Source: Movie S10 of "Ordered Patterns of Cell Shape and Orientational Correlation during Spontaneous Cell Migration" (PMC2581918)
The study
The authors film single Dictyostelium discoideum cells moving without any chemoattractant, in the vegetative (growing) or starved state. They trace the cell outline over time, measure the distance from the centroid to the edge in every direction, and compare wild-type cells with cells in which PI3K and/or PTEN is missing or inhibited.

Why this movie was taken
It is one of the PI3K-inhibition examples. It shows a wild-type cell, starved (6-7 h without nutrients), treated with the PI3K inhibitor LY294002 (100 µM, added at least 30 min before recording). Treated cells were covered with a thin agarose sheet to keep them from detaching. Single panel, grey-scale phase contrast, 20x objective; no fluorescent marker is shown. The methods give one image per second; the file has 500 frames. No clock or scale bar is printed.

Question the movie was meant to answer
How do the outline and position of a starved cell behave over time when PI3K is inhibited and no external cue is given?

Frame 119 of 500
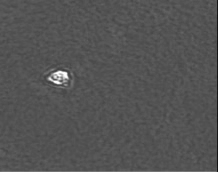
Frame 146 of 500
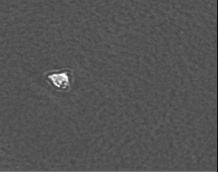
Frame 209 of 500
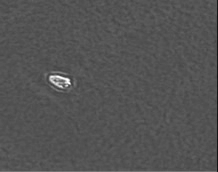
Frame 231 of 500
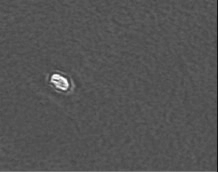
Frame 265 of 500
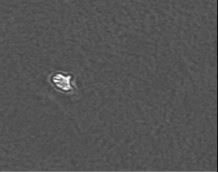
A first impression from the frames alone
Cytoplasm left behind by retraction may seed the next front. Seen: around frames 72-119 a thin margin appears where the thick body withdraws, and it fills briefly about 10-30 s later. Around 385-391 the body again leaves a thin rimmed lobe. An arm of thick cytoplasm enters it by 400-414, its rim closes by 428-442, and the fastest step of the movie goes that way by 455. A third lobe, left near 455, is still unfilled at the end. Inference: a flattened, still-adherent remnant could be an easy route for returning cytoplasm, or a membrane patch primed for actin assembly. The next front would then be placed by where the cell last retracted, which would favour reversals and explain activity without net travel. The notes treat 'remnant' and 'new protrusion' as alternatives; one may turn into the other. There are only three cases, one of which did not convert.

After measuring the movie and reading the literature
Thin lobe left behind, later refilled once
In one PI3K-inhibited slime-mould cell, 1 of 3 thin edge lobes was clearly left behind by the retreating body and clearly refilled about a minute later, but whether such lobes place the next front is untested: a visible lobe predicted advance in only 2 of 4 cells and there was no usable untreated control.

What is missing comes first. There is no usable untreated control (S5 and S6 have opposite phase contrast and my outlines failed), no actin or adhesion marker, and no test on independent events. The claim that left-behind lobes place the next front is therefore untested as a cause.

The cell has PI3K inhibited and wanders without going anywhere: path 38.5 px, net displacement 5.3 px. Of three lobes described, one is clear. Between frames 372 and 391 the thick body withdraws about 5 px from the left, and a rim brighter than the ordinary fringe stays where the body edge had been; nearly all its pixels had been body within the previous minute. It stays thin until about 430, creeps outward by about 2 px, and the body then returns into it at 447-459. The thick arm runs beside the lobe rather than into its middle. The early corner thins and only partly thickens again. The late lobe lay mostly outside recent body area when first seen and is never refilled.

Does retraction place the next front? The evidence is mixed. In the main movie newly protruding sites had been vacated only slightly more often than any site (49% against 45% in 60 s), at the edge of what phase-randomised outlines give, and inside their range in the cell's own frame. Against an ordinary reading, the 30-s window and stricter thresholds in the lab frame exceed the surrogates, as do S9 and S14, and S12 in the centroid frame only. These surrogates do not contain notch-like shapes, so I do not treat the excess as decisive.

A visible lobe is more informative in some cells. At positions matched for concavity and retraction depth, lasting advance followed in 44% with a lobe and 23% without in the main movie, surviving removal of the two largest events. S14 agrees; S9 and S12 do not: 2 of 4 cells.

The simplest account is a thin sheet left by a loosely polarised cell and refilled when the body drifts back. A weak active protrusion, a guiding remnant, or a closing cup or vacuole-like cavity (compare S14 frames 40-130) cannot be excluded.

In what I read and saw (text, Figs 4 and 5; Fig. S3 not seen), the source paper does not report this. The nearest known result is memory of recent pseudopod position that does not need PI3K. What is left is a modest, testable lead.

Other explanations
(1) The remnant guides or primes the next front (first reader), about 15%. For: lobe 2 and the matched association in 2 of 4 movies. Against: null in 2 of 4; 1 of 3 lobes clearly converted; outward movement of the lobe-2 rim before filling may be new protrusion.
(2) The lobe is itself a weak active protrusion, about 14%. For: 21 of 28 lobe-3 pixels at frame 450 lay outside recent body; the lobe-2 rim advances about 2 px before filling. Against, for lobe 2: the rim first sits where the body edge had been.
(3) Cup closure, contractile vacuole or another clear compartment, about 10%. For: a dark cavity about 4 px across lasts about 65 s and disappears at 455-461; S14 has a bite at frames 40-100 and a round hole at 130. Against: lobe 2 starts as the body edge moves in by 5 px; no marker.
(4) Optical fringe or threshold artefact, about 6%. For: cells are bright with dark halos and fringes, lobes are about 4 px wide, and the lower-right fringe is nearly as bright as lobe 3. Against: the lobe-2 rim exceeds the fringe and stays fixed while the body moves.
A bleb would lie beyond the earlier edge; lobe 2 at first does not.

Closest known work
Nearest, opened: PMC7877599 (passages): short-term memory of about 20 s enhances a new pseudopod at the position of a previous pseudopod; PI3K-pathway mutants keep normal left-right bias. Same: recent local edge history places the next front without PI3K. Differs: the trace is of extension, scored in moving cells. Left as new: only the possible role of a visible retraction remnant, in 2 of 4 inhibited cells, unproven.
PMC3310873 (opened, passages): an active pseudopod leaves a local trace that raises later excitability; model plus tracking; no left-behind lobes.
PMC2668753 (opened, passages): cytoplasm flows into the new pseudopod, not the existing one, which merges with the body; pi3k1/2-null similar to wild type. Differs: the older lobe is not refilled.
PMC8942371 (abstract only): in other migrating cells Rac1-GTP peaks at maximal local retraction speed; a possible link from retraction to protrusion; no lobe.
PMC5532237 (abstract only): chemotaxing Dictyostelium bleb preferentially from concave regions; geometry alone could choose the site.

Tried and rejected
Threshold +21 above background on the main movie caught the frame border. The wild-type segmentation crashed once, then caught only the bright cell centre (a check picture), so S5 and S6 ratios (1.03, 0.19) are not used. Raw pixel reoccupation ratios (main 1.27, S9 1.26, S12 1.24, S14 4.15) are all above 1 but have no surrogate and are not relied on. The unmatched lobe test (main, within vacated sites, 75% against 36%, ratio 2.09, null 0.47-1.64; S9 2.35, null 0-2.74; S12 1.18, null 0.31-2.19; S14 2.00, null 0-2.26) was replaced by matching. Automatic lobe lists include fringes, so no automatic conversion fraction is quoted. Bleb reading rejected for lobe 2 because the rim first sits at the earlier edge.

